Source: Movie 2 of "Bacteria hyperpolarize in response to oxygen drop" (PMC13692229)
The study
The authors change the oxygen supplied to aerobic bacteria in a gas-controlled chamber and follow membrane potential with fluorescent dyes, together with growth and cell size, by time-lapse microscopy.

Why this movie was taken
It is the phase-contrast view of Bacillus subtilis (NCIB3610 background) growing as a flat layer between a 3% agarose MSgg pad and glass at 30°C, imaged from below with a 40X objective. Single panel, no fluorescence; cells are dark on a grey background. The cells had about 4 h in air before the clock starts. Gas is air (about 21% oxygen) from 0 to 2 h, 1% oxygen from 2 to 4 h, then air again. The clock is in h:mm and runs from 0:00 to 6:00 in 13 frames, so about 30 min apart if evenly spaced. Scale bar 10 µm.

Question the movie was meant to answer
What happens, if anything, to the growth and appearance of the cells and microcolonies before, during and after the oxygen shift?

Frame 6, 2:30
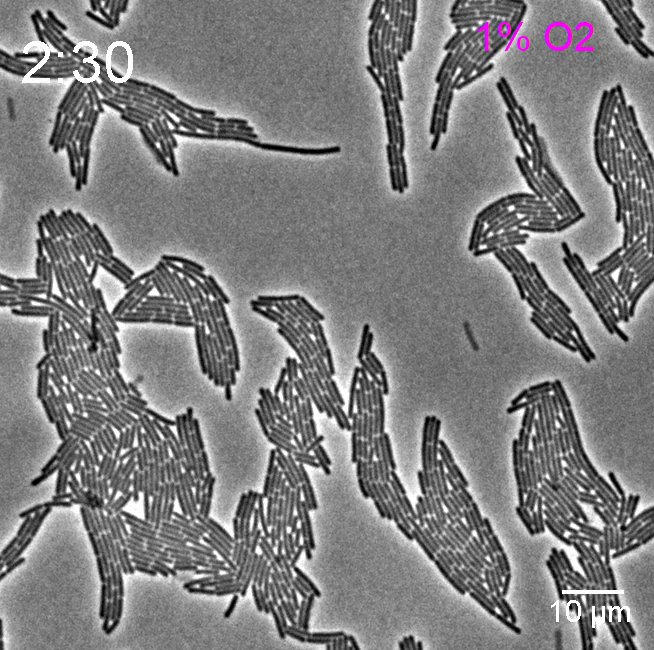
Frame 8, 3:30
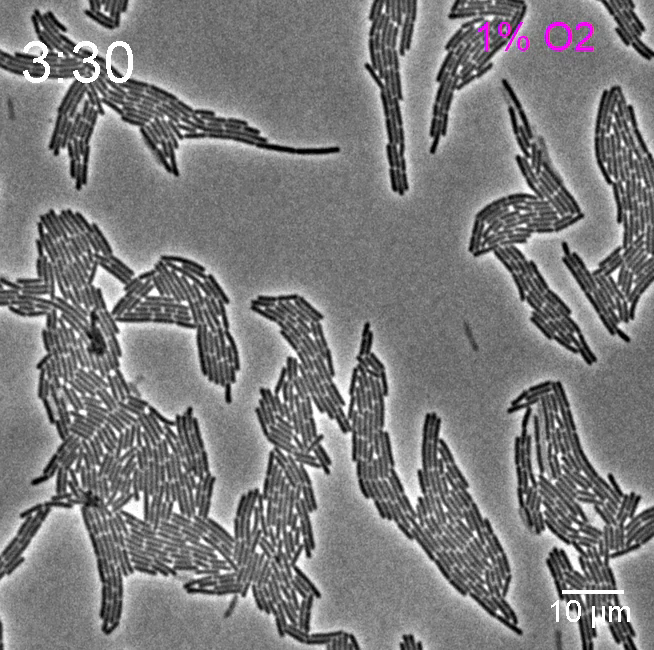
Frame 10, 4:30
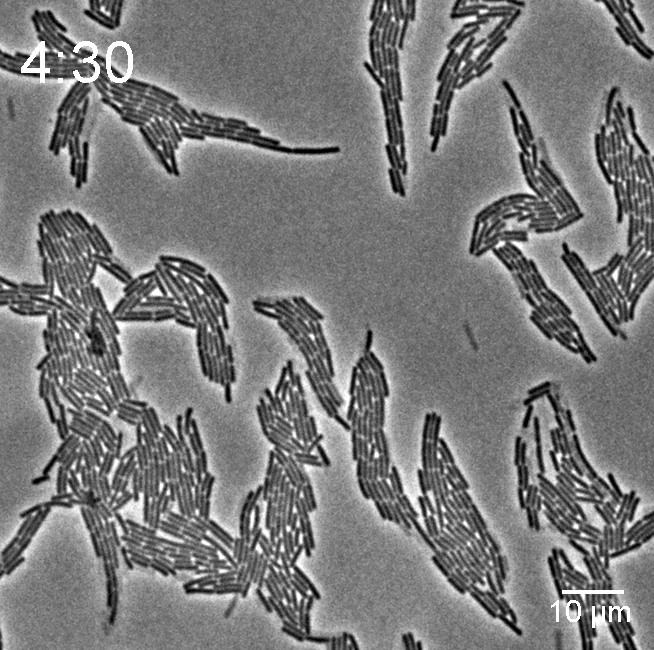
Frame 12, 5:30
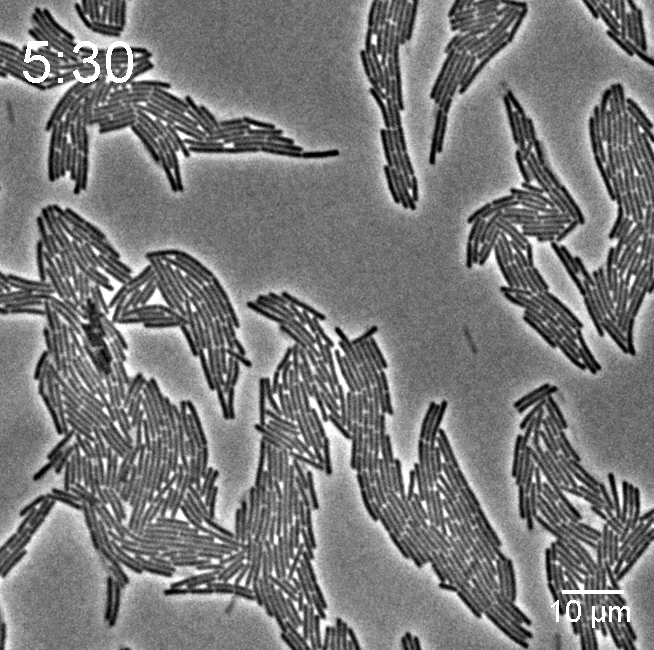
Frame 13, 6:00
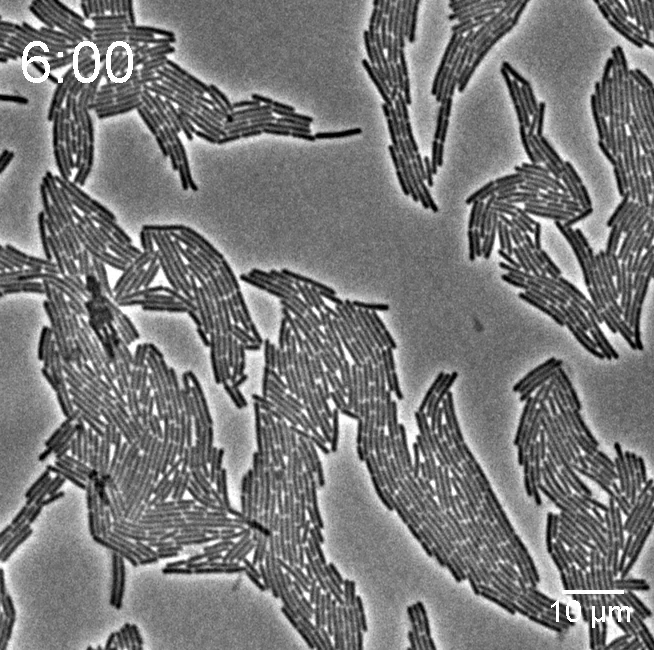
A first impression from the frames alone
Cell loss is patchy between neighbouring colonies and seems to run along files of sister cells. Frames: the hooked raft loses flank and inner cells by 4:00 and much of its cap by 4:30, leaving isolated single files. The column thins from about four files to two near its end. The spindle-shaped colony a short distance away loses only scattered cells. Loss occurs in thin columns and in a large mass, so crowding or a local oxygen gradient does not obviously sort it. Established knowledge: B. subtilis sister cells often stay in chains, and SigD-dependent autolysins such as LytF are expressed in only part of the population, with states inherited over several divisions. Inference: susceptibility to low oxygen may be inherited by lineage. Correlated loss along files has not been measured; local mechanics or adhesion could give the same look.

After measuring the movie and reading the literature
Low oxygen empties bacterial rafts in local patches
In one field of soil bacteria given 1% oxygen, 76 of 959 outlined cells clearly vanished in clusters, starting more than an hour after the oxygen drop and continuing into the first hour of restored air, and the movie does not show that those which vanish are each other's close relatives.

The part that fails comes first: loss along files of sister cells is not shown. A cell is likelier to be lost beside a lost cell in either direction (0.36 end to end, 0.24 side by side, base 0.08). With edge and neighbourhood matched, end pairs are 10 against 6.8 expected (p=0.06), side pairs 12 against 5.8 (p=0.002); after merged objects are split, end pairs are 9 against 7.5 (p=0.30). Pedigrees, which the kinship claim needs, cannot be drawn at 30 min spacing. Files are only a proxy for sisters, and a weak effect would be missed.

The loss itself is real: 76 of 959 outlined objects are clearly gone by 4:30 and 23 are uncertain, in a field that barely moves. Gaps open, ghosts remain, and the same-field ThT movie is dark there at 4:00.

I added the missing before-and-after test without cell outlines. Vanished area is at most 0.03% per step up to 3:30, then 0.65%, 0.80% and 0.73% in three steps to 5:00, and 0.04% in the next. Loss therefore starts more than an hour into 1% oxygen, and continues for an hour after air returns. Low oxygen, its reversal, or both may be responsible; no constant-air movie at this scale separates them.

Loss is patchy. Losses clump over 11 um tiles with edge matched (p=0.0005). Dark area falls 17% in the hook and 15% in the column against 1.5% in the spindle, while the whole field gains 0.8%. The hook-spindle contrast is weaker than it looks: 13/69 against 5/75, p=0.04, chosen afterwards, not significant at edges, and the two lose alike from 4:00 to 4:30.

Position gives no simple rule. Edge objects are lost more (59/523 against 17/436), but by pixel the loss is high at the edge, low at 6-18 px and high again deeper in. That leaves the first reader's remark on crowding largely standing.

Strong hyperpolarisation does not mark the cells that go. ThT at 2:30 and 3:00 is no guide once edge is matched. At 3:30 the lost set is dimmer, probably in part because some are already leaking.

Autolysis of poorly energised cells, with local conditions or spread, fits best; de-energisation is a known trigger (PMC13749677). Lysis, cause and mechanism are inferred. The paper's text and the captions read describe arrest and shrinkage, and death with antibiotics at 5%; its figure images were not available. All counts are from one field. Next: Sytox at 1% oxygen and in constant air, without ThT, every 5 min, with pedigrees.

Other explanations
1. Inherited susceptibility of lineages (SigD or autolysin state), about 12%. For: clumping, short runs of 2-3 cells, rafts may be clones. Against: no end-to-end excess beyond proximity (9 v 7.5, p=0.30); side neighbours cluster as much or more. Needed tests not possible here: pedigrees (30 min frames), SigD or lytF reporter, mutants.
2. Local spread or mechanics (lytic products, shared wall, poor pad contact, detachment), about 20%, overlapping the best explanation. For: clustering in both directions. Against: mechanics alone does not explain the sharp start after 3:30 and stop after 5:00. Not tested.
3. Dye or light damage from ThT imaging, about 13%. For: ThT-stained field, and ThT is high just before loss. Against: shared by all rafts, so does not explain patches; the paper shows shrinkage, not survival, without ThT. Needs a no-dye field.
4. Inward shrinkage mistaken for loss: true for part of the automatic calls (of 109 loose calls, 22 rejected by eye and 18 uncertain) and inflates the outermost pixels. It does not explain gaps wider than a cell or ghosts.
5. Local oxygen well from crowding. Partly for: higher pixel loss in the deepest zones (5.9-10.3%). Against: also high at edges, low in between.

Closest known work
Nearest: PMC13749677 (passages opened). B. subtilis autolyses on de-energisation (citing Jolliffe 1981), loses potential under coverslips, and lysis is heterogeneous in culture. Same: minority lysis tied to energy state. Differs: liquid culture, no imposed oxygen step, no spatial analysis in the passages read. What is left as new: timing of loss relative to a 1% oxygen step and its local clustering, in one field.
PMC13729185 (passages opened): lysis of subpopulations in ytr mutants through autolysins; different trigger, no kinship measure in the passages read.
PMC13692229 (source, opened): oxygen drop, hyperpolarisation, shrinkage; death discussed only with antibiotics.
PMC12456302 (abstract only): states inherited in bacterial microcolonies; not lysis.

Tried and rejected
Three automatic rules (56, 109, 119 losses) disagreed; replaced by shuffled eye scoring of their union. The strong end-to-end result in the split-cell test (43 pairs against 19) was rejected because 34 of those pairs lie within one originally scored object and share its call. Greater length of lost objects (5.3 against 3.8 um) shrank to 3.2 against 3.1 um after splitting (AUC 0.57, p=0.01). A simple edge rule was dropped when the pixel test came out U-shaped. The claim that loss belongs to the low-oxygen period was narrowed because the last two of the three main loss steps follow the return of air. Hook lineages could not be traced by eye to 0:00. Papers searched for on surfactin and survival of oxygen depletion were not found in the archive.

